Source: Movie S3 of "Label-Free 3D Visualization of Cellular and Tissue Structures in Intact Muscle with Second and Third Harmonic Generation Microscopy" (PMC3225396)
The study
The authors image mouse muscle without dyes, using second and third harmonic generation (SHG and THG) microscopy, to learn which structures these signals reveal and in what detail. The tissue is the cremaster, a thin muscle sheet, taken from male C57BL/6 mice.

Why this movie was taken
It is a time series of a cell the authors call a leukocyte, in freshly explanted, unfixed, unstained cremaster. For such recordings the tissue was kept in balanced salt solution at physiological temperature. The single greyscale panel shows forward-detected THG (excitation about 1270-1275 nm, detection 417-477 nm). THG is not a specific marker: it arises where refractive index changes, such as at cell, nucleus and fibre borders, so several tissue structures can appear bright. The matching figure panel is a single optical section. The printed clock runs from 0 to 140 sec over 71 frames, about 2 s apart. No scale bar is visible in the first and last frames, and no scale is stated for the movie.

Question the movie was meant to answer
What, if anything, do the shape and position of the unlabelled cell do over time within the tissue?

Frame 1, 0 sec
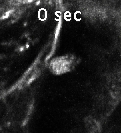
The cell at the centre, which the authors call a leukocyte, sits in living cremaster, a thin sheet of muscle fibres, vessels, nerves and connective tissue. Leukocytes patrol such tissue by crawling: actin polymerisation pushes out a thin front, myosin contraction pulls in the rear, and the soft cell body squeezes along whatever surfaces and gaps it meets. Explanting the muscle stops blood flow but leaves resident and already emigrated cells able to move at body temperature, and cutting the tissue may itself alert them. The recording asks whether this cell changes shape or place over 140 s, without any dye.

At the start the cell is compact and slightly elongated, with one end against or very near a bright linear tissue border. This could be the edge of a fibre or vessel, or a connective-tissue strand, since all of these can shine in THG. The cell's interior is densely speckled, as expected if granules, vesicles or other organelles create many small refractive index steps; that fits a granule-rich leukocyte but does not identify the type. Away from the border the body thins into a dimmer, ragged margin, which could be a flat protrusion, a trailing end, or a part leaving the optical section. The surrounding dark space is optically uniform, perhaps fluid or loose matrix. One frame cannot show whether the cell is moving.

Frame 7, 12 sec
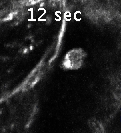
The cell leaves the tissue border and turns as it goes. The whole tissue drifts by about a fifth of the cell's width, but the cell moves about 0.4 of a body diameter relative to it, so a gap opens. For the first 8 to 10 s the side facing the border withdraws somewhat more than the far side advances, and the cell becomes a little rounder. By 12 s it has lengthened again slightly, with its long axis turned toward the border's upper stretch, so it is sliding along the border as well as away from it. This fits a leukocyte loosening its hold and drawing in its rear by actomyosin contraction, making the ragged far margin more likely a front than a tail.

The interior reorganises too. By about 4 to 6 s the evenly speckled contents give way to an intense cluster on the trailing side and a dimmer, rimmed region ahead, and this arrangement persists. Nuclei of blood leukocytes look dark in THG and granular cytoplasm bright (PMC5109028), so the cluster is probably granules and vesicles packed behind the nucleus. Rolling or tilting through the optical section could produce part of this pattern; the neighbouring borders stay sharp, so a general focus shift is less likely. Passive displacement by fluid is not excluded.

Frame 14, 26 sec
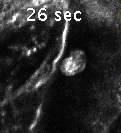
The cell keeps sliding along the border until about 16 to 18 s and then reverses. Relative to the neighbouring tissue its body travels back toward the border and toward its starting place, by more than half of the earlier retreat, and the gap narrows. The cell also becomes longer and two-lobed, plainly by 18 to 22 s, with a shallow notch at 26 s between a broad, granular lobe near the border and a dimmer lobe beyond. The packed cluster stays compact until about 16 s, then loosens into coarse speckles filling the near lobe.

Local relaxation of cortical actomyosin would let cytoplasm and granules flow into a widening lobe, so this is probably active reshaping. However, at 18 to 20 s the cell dims while the border and nearby strands also change form. The tissue has moved in depth; it moves back at 22 s and then beyond its earlier level by 26 s, so the section is not the same. Some of the growth, the regrouping and even the apparent return may therefore be a different slice of the cell. The reversal weakens my earlier front-and-rear assignment; the granule-rich side may not be a tail.

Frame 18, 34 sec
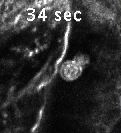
The cell draws in a waist between its two lobes, so the shallow notch becomes a distinct neck by 30 s. The near lobe rounds up and, allowing for tissue drift, completes its return: by 30 to 34 s it lies almost exactly where the cell body was at the start, with almost no gap to the border. Meanwhile the far lobe becomes a smaller, dim, soft-edged knob. The first departure therefore ended without net displacement. Because the lobes shift apart slightly, the cell has stretched as well as moved. A cortical actomyosin constriction pressing cytoplasm and organelles into the near lobe would probably do this. Two touching cells, or a section cutting only the edge of the far lobe, remain possible.

The near lobe's contents also spread from a dense cluster into a speckled ring inside a thin, darker band and a sharp outer rim, clearest at 32 to 34 s. This may be granules surrounding a nucleus, with an organelle-poor cortex outside, or the nucleus itself seen in outline, although leukocyte nuclei usually look dark in THG (PMC5109028) and this centre is speckled. The section still shifts a little until about 30 s, so the layering may partly be a new slice, and where the nucleus lies stays open.

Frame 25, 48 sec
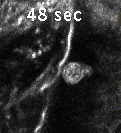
The cell extends and then withdraws a protrusion while its round body stays in place against the border. The soft far lobe sharpens at about 36 s, lengthens into a pointed cone by 40 s, then shortens to a blunt knob by 48 s. Meanwhile it swings around the body, away from the border's upper stretch. Actin assembly probably drives the tip out, and weak adhesion plus actomyosin contraction would let it retract; this fits a leukocyte probing its surroundings without committing to a direction. Once drift is allowed for, the body barely moves.

At its longest the cone merges broadly with the body, so the neck was transient and my two-cell alternative is less likely. The concentric inner ring persists through most of this reshaping, favouring a stable structure, probably the nucleus or organelles around it, over a chance grouping of granules. The neighbouring borders and puncta keep their form, arguing against a general focus shift, though the tip could still tilt out of the section.

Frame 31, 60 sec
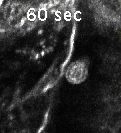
The cell finishes drawing in its protrusion and then puts out a fainter one in a different direction, while its body stays anchored or lodged beside the border. The knob is reduced to a thin cap by 52 s, leaving the cell nearly round. From 54 s a dim, soft-edged bulge rises on the side nearer the border's upper stretch, and it is still there at 60 s. After tissue drift is subtracted, the body has hardly moved, so the cell is changing where it protrudes rather than migrating.

The bulge's dimness suggests thin, organelle-poor cytoplasm, as in a young actin-driven protrusion or a pressure-driven bleb; THG cannot tell these apart. It may also be the old lobe swinging back around the body, partly outside the section.

The inner ring and outer rim stay concentric throughout, so the protrusion changes without visibly rearranging the cell's core. This further supports a nucleus, or organelles packed around it.

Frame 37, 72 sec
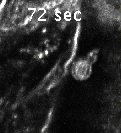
The cell turns its faint bulge into a definite protrusion, which slants along the border's upper stretch and only gradually away from it. A small tip appears at 64 s and lengthens into a thin spike by 66 s. By 70 to 72 s it has widened into a rimmed lobe on a narrow neck, reaching roughly two-thirds of a body diameter. Starting as a spike and filling out later fits actin-driven extension followed by cytoplasmic inflow better than a bleb, which usually begins round. The tissue's depth shifts slightly around 62 to 68 s and returns by 70 s, so part of the spike's first appearance may be tilt into the section, but the lobe outlasts that shift.

Meanwhile the body becomes slightly narrower, mainly by withdrawing on its border side, and a slight gap reopens there. Cortical contraction and loosened adhesion probably supply material to the lobe, though a shifted slice could mimic this. The inner ring stays in the body and becomes more oval, so the core has not followed: after subtracting drift, the body moves only about a tenth of its diameter, and this still looks like probing.

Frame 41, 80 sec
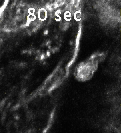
The cell opens the narrow neck of its protrusion into a broad base, and its body begins to extend into it. Through 76 s the lobe lengthens and its tip bends farther from the border, while the body stays nearly round. By 78 to 80 s the base has widened into a shoulder continuous with the body, making the cell pear-shaped with a thinner, dimmer tip. Actin assembly probably advances the tip, while cortical relaxation at the neck lets cytoplasm flow in behind it.

After subtracting drift, the tip advances more than the body, but the body also shifts slightly the same way and its gap from the border widens. This goes beyond the probing described earlier and may be the start of a forward step, though sustained migration is not yet shown.

The round inner ring gives way to an oblong speckled region, brightest on the border side. The nucleus or surrounding organelles may be deforming toward the protrusion, or the cell may be tilting; the nearby borders keep their form, so a general focus shift is less likely.

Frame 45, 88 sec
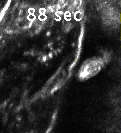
The cell takes on a front-to-rear polarity, and its body starts to follow the protrusion. The bent, sharp-edged tip broadens by 84 s and by 88 s has become a dim, hazy fan ahead of the body, one edge of it turned up along the border rather than away, while the shoulder fills with speckled contents and the outline becomes a tapered oval. Measured against the neighbouring puncta, the body's centre moves about a fifth of its width toward this front, but the rear tip hardly moves. The cell is therefore advancing by reshaping, with full translocation not yet shown.

From 82 s, signal gathers on the border side and by 88 s forms an intense wedge at the narrowing rear, with a dimmer, rimmed region ahead of it, the same layout as at 4 to 16 s. Rear actomyosin contraction is probably squeezing cytoplasm forward and crowding granules and vesicles behind the nucleus; in other motile leukocytes lysosomes move to the rear and promote myosin activity there (PMC8184920). This restores the granule-rich side as a likely tail, which I had doubted at 26 s. Nearby structures keep their brightness, so a general focus change is unlikely, though the cell may be tilting, and the front's haziness may mean it is partly out of section.

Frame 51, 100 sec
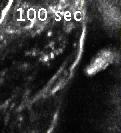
The cell now completes a forward step: its rear detaches and follows the front, the translocation that was missing at 88 s. After subtracting drift, the rear tip barely moves until about 92 s, then travels roughly half a body width away from the border by 100 s, nearly doubling the gap. Speckled contents fill the formerly hazy front, with a faint margin still ahead, and the body narrows into a tapered club.

The granule-rich wedge condenses into a compact knob at the rear by 96 to 98 s, then stretches into a narrow streak reaching forward by 100 s. Rear actomyosin contraction, with adhesion release, probably packs these contents, pulls in the tail and drives cytoplasm ahead, supporting the tail assignment. The inner ring is no longer distinct, so the nucleus may be deforming or rotating, or lying outside the section.

A thin side spike near the front, clear at 94 to 96 s, is gone by 98 s, perhaps a brief filopodium-like probe or a remnant of the earlier front.

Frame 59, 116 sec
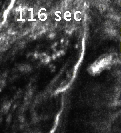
The cell continues its forward step until about 110 s, moving its contents ahead faster than its tail. By 102 s the granule-rich knob has left the rear tip and gathered about half a body width forward, leaving a dim, tapered tail that follows more slowly. The body then lengthens and bends, and its front reaches the edge of the view. Rear actomyosin contraction probably drives cytoplasm and granules forward while the emptied tail detaches, and the bend suggests the front is turning or following a surface. Tilting could also redistribute the signal.

Between 110 and 114 s the tissue or focus shifts in depth: the border joins into a continuous line and the surrounding texture changes. The cell's brighter, elongated core, dim rim and blunter rear therefore probably show a different slice, and its apparently smaller gap to the border is not evidence of retreat. The cell remains elongated and polarised, but further advance cannot be measured here.

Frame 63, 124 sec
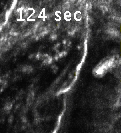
The cell keeps creeping away from the border, but much more slowly than in its earlier step. The border and neighbouring puncta now hold their form, so the slice is steady enough to measure movement again. After subtracting tissue drift, the rear gains only about a sixth of the body's width, mostly by 118 s, then little more. The front meets or passes the edge of the view, so the cell's full length and any advance there cannot be judged.

The rear becomes rounder and more sharply outlined, and by 120 to 124 s the diffuse speckles behind the front have condensed into a dense core, heaviest just inside the rear and surrounded by a dimmer margin. The tail has probably been drawn in, with actomyosin contraction holding granules and vesicles in a compact mass inside an organelle-poor cortex. The regathering suggests repeated packing and forward release of contents, as at 88 to 102 s, although rotation of the cell alone could also bring denser contents into the section.

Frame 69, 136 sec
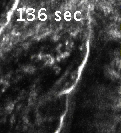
The cell resumes its advance away from the border, and it probably also starts to leave the optical section. After subtracting tissue drift, its rear gains roughly two-thirds of a body width, fairly steadily from about 126 to 134 s, so the near-pause at 124 s was temporary. A pause followed by renewed retraction fits the stepwise crawling of leukocytes, with actomyosin drawing in the rear after the front has gained hold, but the front is now outside the view.

The dense core just inside the rear stays compact until about 130 s, then fades. By 136 s only a dim, patchy arc remains and the rear outline is hazy. Granules and vesicles may have been driven forward out of view, as they were around 102 s. However, the rim blurs as well, while the border and neighbouring puncta stay sharp, which better fits the cell itself climbing, sinking or tilting out of the section. Some of the rear's apparent gain could therefore come from this change of slice.

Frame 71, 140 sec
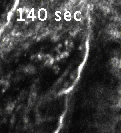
The cell continues away from the border and has almost left the view by the end. After subtracting the small tissue drift, its rear gains about a quarter to a third of a body width between 136 and 140 s, and the visible part shrinks to a small speckled patch. The hazy rear briefly regains a rounded, rimmed outline with a dimmer interior at 138 s, so it has not sunk out of the section altogether. Its contents stay far dimmer than before 130 s, however, so the cell is probably crawling out of view and lying partly out of the section at once. Actomyosin contraction is probably still drawing in the tail behind a front we cannot see.

Over the whole recording, the cell first left the border and came back, probed beside it, then polarised and moved away in steps, while the neighbouring puncta largely kept their arrangement. Its rear ends about one and a half body diameters from where it began relative to the tissue. The tissue itself drifted about as far across the view, so the cell's exit owes as much to drift as to crawling, but the widening gap does not. Such stepwise movement with reshaping supports active leukocyte-like crawling over passive displacement, but THG shows neither the cell type, the motor proteins nor any guiding signal.

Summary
A leukocyte crawls by pushing out an actin-rich front, moving its contents into it, then contracting its rear. That mechanism is known from other work; THG shows only the outlines and inner structure. From 0 to about 18 s this cell left the tissue border and slid along it, its contents packed on the trailing side. It then reversed, formed two lobes, and by 30 to 34 s its body was back where it began, though the section shifted in depth between 18 and 30 s. From 34 to 60 s it extended and withdrew a cone while its body stayed beside the border. At 64 to 72 s a new spike widened into a lobe slanting along and away from the border. From 78 to 88 s the body began entering it and speckled contents gathered at the opposite end. The rear released at about 92 s and followed until about 110 s, when a larger depth shift interrupted measurement. After a near-pause around 118 to 124 s it advanced again while dimming, and by 140 s only a small patch remained in view, about one body diameter from the border.

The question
The movie answers this partly, but clearly on the main point: the cell changes shape repeatedly, makes one excursion without net displacement, then leaves its position. Shape change is plainest at 40 s (pointed cone), 80 s (pear shape with a bent tip) and 100 s (tapered club). Displacement is plainest from 92 to 100 s and 126 to 140 s, when the gap to the border widens while neighbouring puncta keep their arrangement. The tissue drifted about 1.4 body diameters across the view, so drift helped carry the cell out of sight, but it cannot widen that gap. Relative to the tissue the rear ended about 1.5 body diameters from its start. Stepwise reshaping favours active crawling. In the authors' companion recording most leukocytes stay put while one moves about 25 µm in 385 s inside the tissue, so moving cells are the exception and bulk flow is unlikely there. Speed and path remain uncertain because there is no scale, one optical section, depth shifts at 18 to 30 s and 110 to 114 s, and a front beyond the view. Cell type and guiding cue are not shown.

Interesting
1. Dense contents pack on the trailing side whenever the cell moves off (4 to 16 s, 82 to 98 s, 116 to 130 s), and spread into a ring while it stays beside the border. Rear contraction may crowd granules behind the nucleus; in other leukocytes lysosomes move to the rear and raise myosin activity (PMC8184920). Confidence is moderate to low, since rotation could mimic it. Fast volume imaging with a granule dye, with and without a myosin inhibitor, would test this.

2. A concentric inner ring persists during probing (about 32 to 76 s) and is lost as the cell polarises. It may be the nucleus, or organelles around it, deforming for migration; nuclei usually look dark in THG (PMC5109028), which favours surrounding organelles. Confidence is moderate for a stable structure, low for its identity. A live nuclear dye imaged alongside THG would decide.

3. The lasting protrusion starts near 64 s, but the rear releases only near 92 s. Front-first starts with delayed rear retraction are known in Dictyostelium moving toward an attractant, where the delayed retraction does not need myosin contraction (PMC5863766), so the delay alone does not show that adhesion holds the rear; dendritic cells can even crawl without integrins (PMC11970720). Confidence is moderate for the delay, low for the cause. Many cells should be timed in three dimensions, with integrins blocked or myosin inhibited; shorter delays after integrin block would support adhesion.

